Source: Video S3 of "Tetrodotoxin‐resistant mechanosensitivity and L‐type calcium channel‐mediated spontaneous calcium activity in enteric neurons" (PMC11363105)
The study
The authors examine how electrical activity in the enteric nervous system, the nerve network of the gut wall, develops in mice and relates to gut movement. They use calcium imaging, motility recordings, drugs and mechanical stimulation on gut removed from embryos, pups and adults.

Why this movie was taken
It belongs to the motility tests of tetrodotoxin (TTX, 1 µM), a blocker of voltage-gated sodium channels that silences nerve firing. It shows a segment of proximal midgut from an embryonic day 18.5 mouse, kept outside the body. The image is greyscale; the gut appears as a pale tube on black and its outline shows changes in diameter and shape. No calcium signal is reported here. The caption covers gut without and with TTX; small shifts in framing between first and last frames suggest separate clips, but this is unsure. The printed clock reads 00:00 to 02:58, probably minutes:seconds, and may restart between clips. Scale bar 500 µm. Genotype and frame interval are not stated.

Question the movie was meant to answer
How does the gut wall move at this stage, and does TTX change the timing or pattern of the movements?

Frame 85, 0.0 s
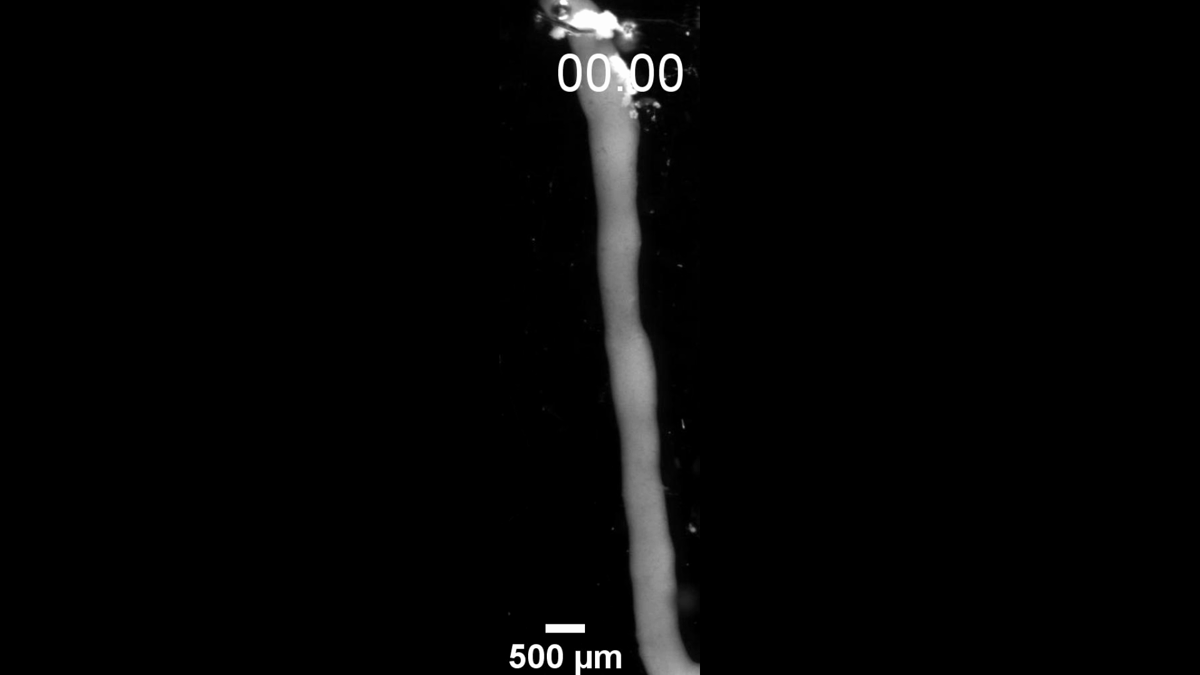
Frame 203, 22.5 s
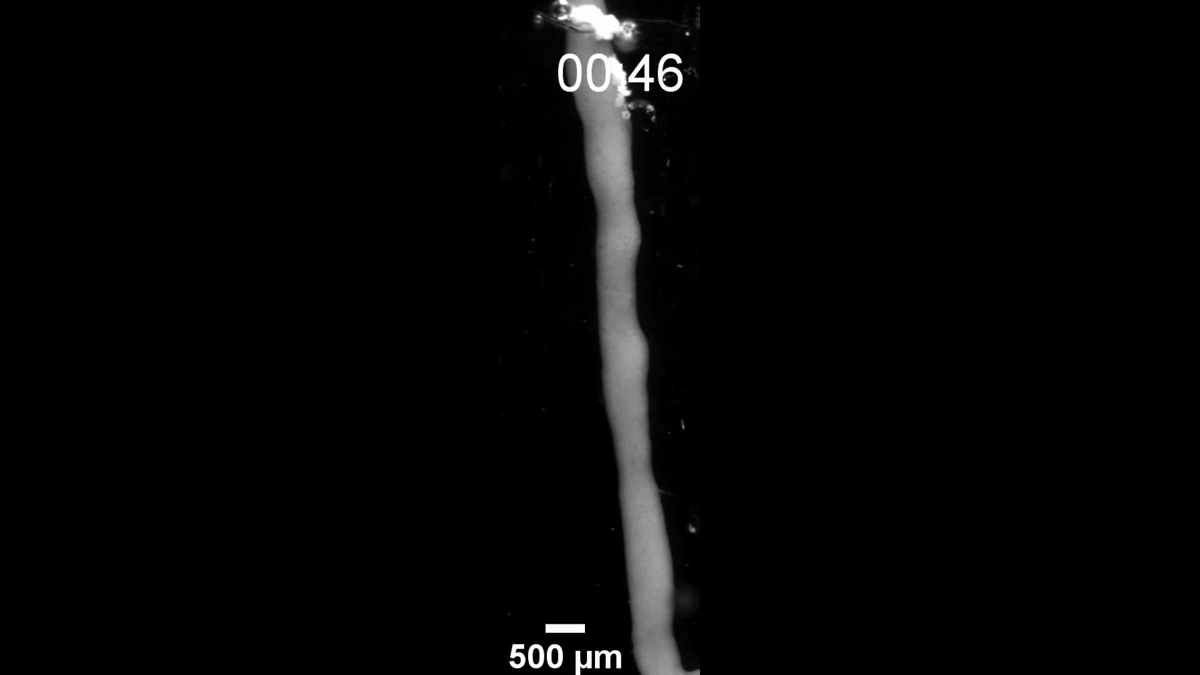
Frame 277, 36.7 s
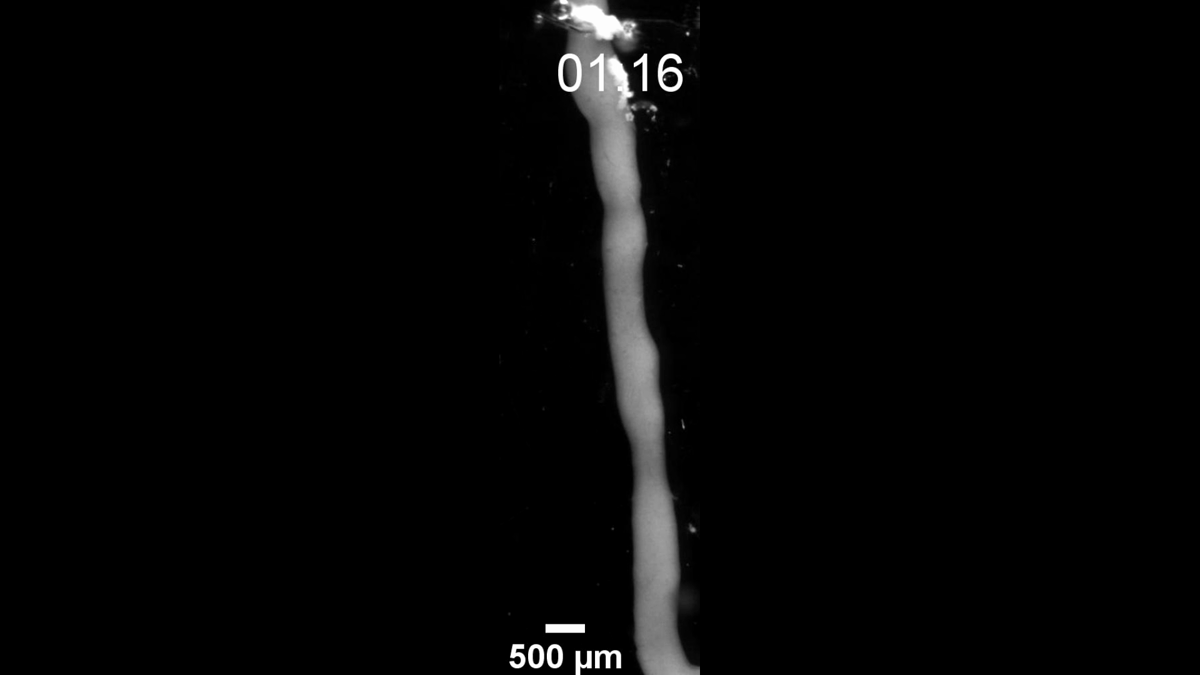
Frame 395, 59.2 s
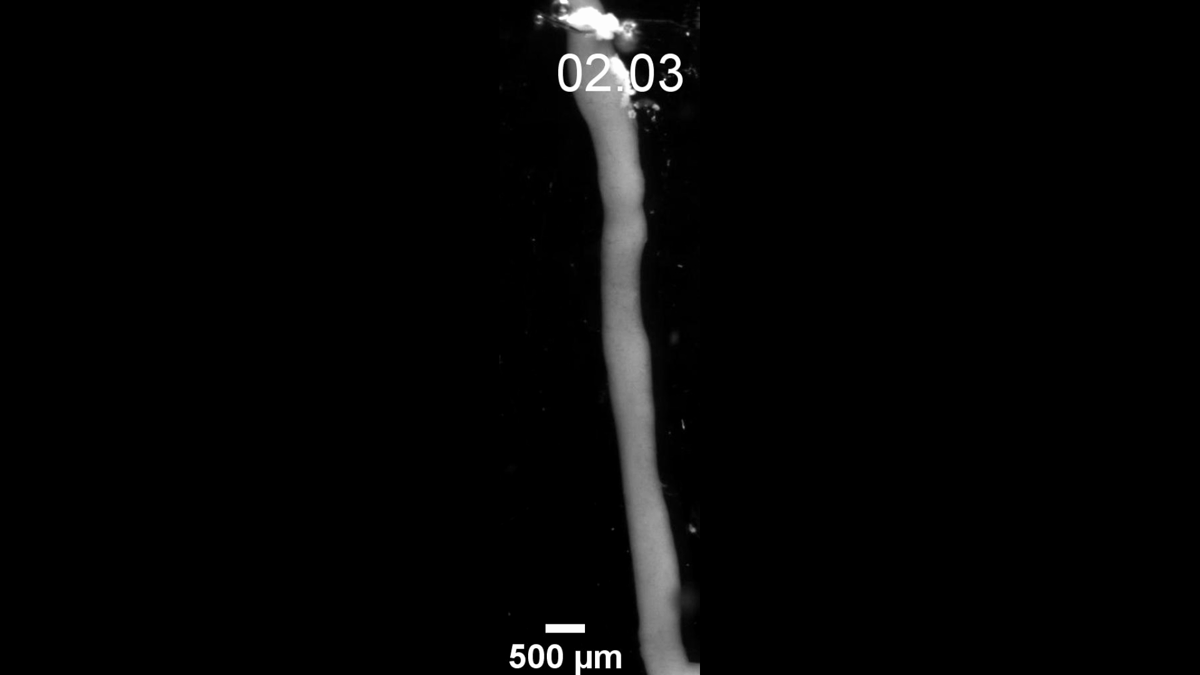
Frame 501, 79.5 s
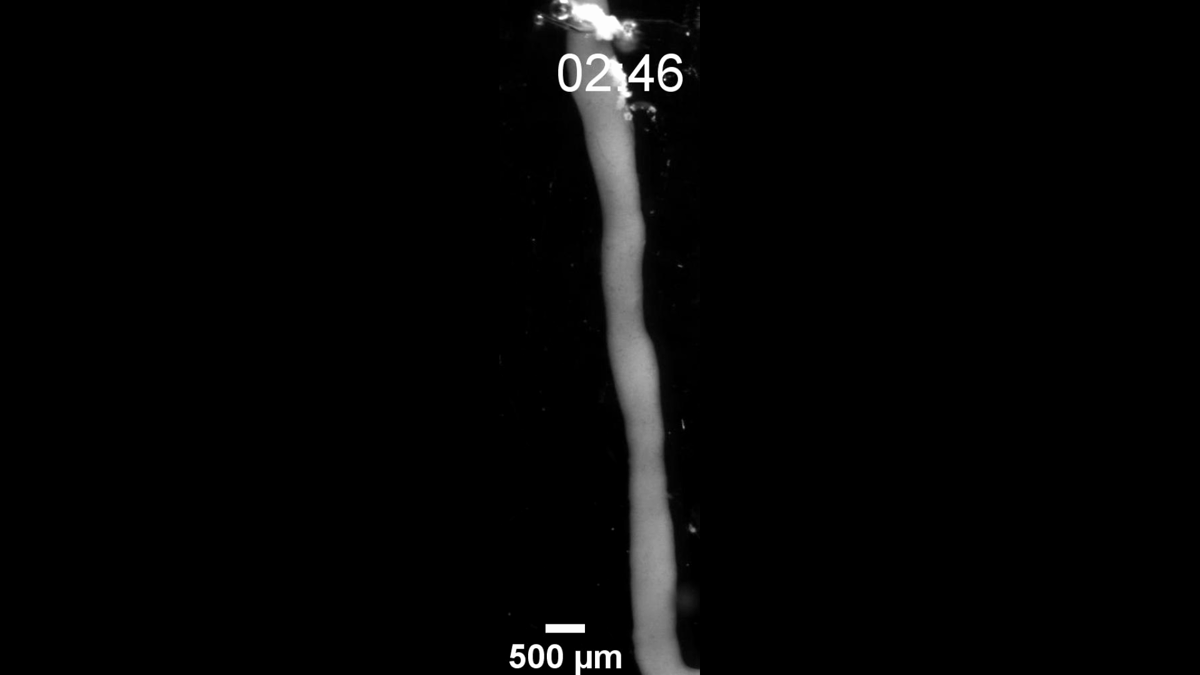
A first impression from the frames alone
TTX leaves only the slow rhythm: fast trains are absent, not made continuous. Seen: in the first clip the circular muscle alternates between fast trains (about 20 to 25 rings per minute, until 00:17 and again 01:14 to 01:53) and isolated rings mostly 7 to 9 s apart. In TTX the same wall beats at about 9 per minute for nearly 3 min with no train, although the one complete baseline gap between trains was 57 s. Known from other work: in adult mouse intestine TTX removes contraction clusters but spares the contractions (PMC7817771), and in 18-week human fetal duodenum it removes quiet periods (PMC10170115). Inference: if nerves only imposed the pauses, blocking them should leave the fast rate running. The slow remainder suggests that at E18.5 nerve spikes help start or sustain the fast state. Drift, temperature or a long gap between trains are not excluded.

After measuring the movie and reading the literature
Nerve blocker removes bursts of fast gut contractions
In one gut taken from a near-birth mouse, two bursts of fast wall contractions alternated with slower ones before a nerve blocker was added and none appeared in three minutes with it, a result that the authors already report and plot.

Just before birth, nerves begin to shape the movements of the mouse gut. This movie compares one upper intestine without and with tetrodotoxin (TTX), which silences nerve firing. The tests needed to show cause (vehicle, washout, long recordings, separate block of excitatory and inhibitory nerves) are not available, so what follows describes one gut.

The first reader's observation holds. The title cards settle which clip is which. Without drug there are two fast trains of rings, at 0 to 17 s and about 74 to 112 s, separated by about 57 s of sparse rings. Lower-gut trains run at about 18 to 21 per minute and the intervals mostly at 6.5 to 9.5. Cut into 17 s windows, 4 of 9 baseline windows contain fast strips and 0 of 10 TTX windows do. In TTX the lower-middle rings beat at 9.4 per minute throughout, though not uniformly: a neighbouring row reaches 10.7 and the lowest rows measured fall to 4.2 to 5.8.

Two measurements narrow the claim that only a slow rhythm remains. Fast-band power in TTX is not zero, and by ratio alone one of ten windows would pass; its peak is about twice the ring rate, so it probably reflects beat shape. The upper gut also sways at 23.6 per minute in all ten TTX windows, while seven of eight specks are nearly still. Its edges move together, so it is not clearly a ring contraction and may start outside the frame. It is weaker in the baseline gaps, which argues against a fast rhythm that ran all along.

The paper reports the main result. It describes alternating high and low frequency contractions in 4 of 10 duodena and 5 of 10 jejuna, shows their loss in TTX, and gives 11 +/- 2 per minute afterwards, which it calls intermediate. This movie was published to show that.

What the paper does not argue is the reader's mechanism, that nerve spikes start or sustain the fast state. The contrast is fair: in adult mouse intestine TTX removes clusters and near-uninterrupted contractions go on, and in 18-week human fetal duodenum it removes quiet periods. Here the fast ring rate is lost. But loss of excitation, of nitric oxide patterning or of pacemaker coupling would look the same. Chance is less likely, as the paper's train rate predicts about 1.6 trains in this clip, but it is not excluded. The two other movies opened cannot test it.

The observation is real and already in the source paper; the mechanism is untested.

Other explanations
1. A long gap between trains, or run-down unrelated to TTX (about 15%). For: only 2 trains seen in baseline, and only about half of guts show the pattern. Against: 0.55 trains per min of 60 s predicts about 1.6 in 178 s, and TTX rings are more regular than those in baseline gaps. Not excluded.
2. Cooling or disturbance from adding the drug. For: in the calcium experiments drugs were added straight to the dish and mixed; the gut lies differently. Against: the upper gut moves at 23.6 cpm in TTX, within the 22-25.6 cpm of that region in baseline trains.
3. A fast oscillator persists in TTX but is uncoupled from the rings (about 10%). For: the 23.6 cpm motion. Against: mainly sway; orthogonal-width fast component only 0.2-0.57 px; weaker in the baseline gaps (0.27-0.70 px) than in TTX, so it is not shown to run continuously before the drug.
4. Measurement artefact. Against: trains survive tilt correction and the same measurement finds 9.4 cpm rings in TTX. Only every second frame was decoded, so aliasing of the 23.6 cpm motion is not excluded.

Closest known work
PMC11363105 (source, opened): same experiment, same drug, same result. What is left is only the unargued direction of nerve control and the residual sway.
PMC7817771 (nearest other paper, opened): adult mouse intestine; TTX abolishes minute-rhythm clusters of 36.7 cpm contractions, which then continue more or less uninterrupted. Same: nerve-dependent clustering. Differs: here the ring rate falls.
PMC10170115 (opened): human fetal duodenum at 18 weeks; TTX removes quiet periods and gives constant bidirectional events. Same: late-fetal onset of nerve control. Differs: here fast trains are lost.
Roberts et al. 2010 (fetal mouse contraction complexes): not found in the searches and not opened; the source says its pattern may correspond to these complexes.

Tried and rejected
Residual 18-19 cpm ring power in TTX as surviving trains: rejected, close to twice 9.2 cpm and no bursts. Residual 23.6 cpm upper-gut motion as ring contraction: not accepted, edges in phase and small tilt-corrected width. The same motion as a rhythm that ran throughout baseline: not supported, weaker in the gaps. Camera shake: unlikely, 7 of 8 specks nearly still. Bright top debris as control: discarded because clock digits may fall in that window. S6 and S2 as replicates: unusable.

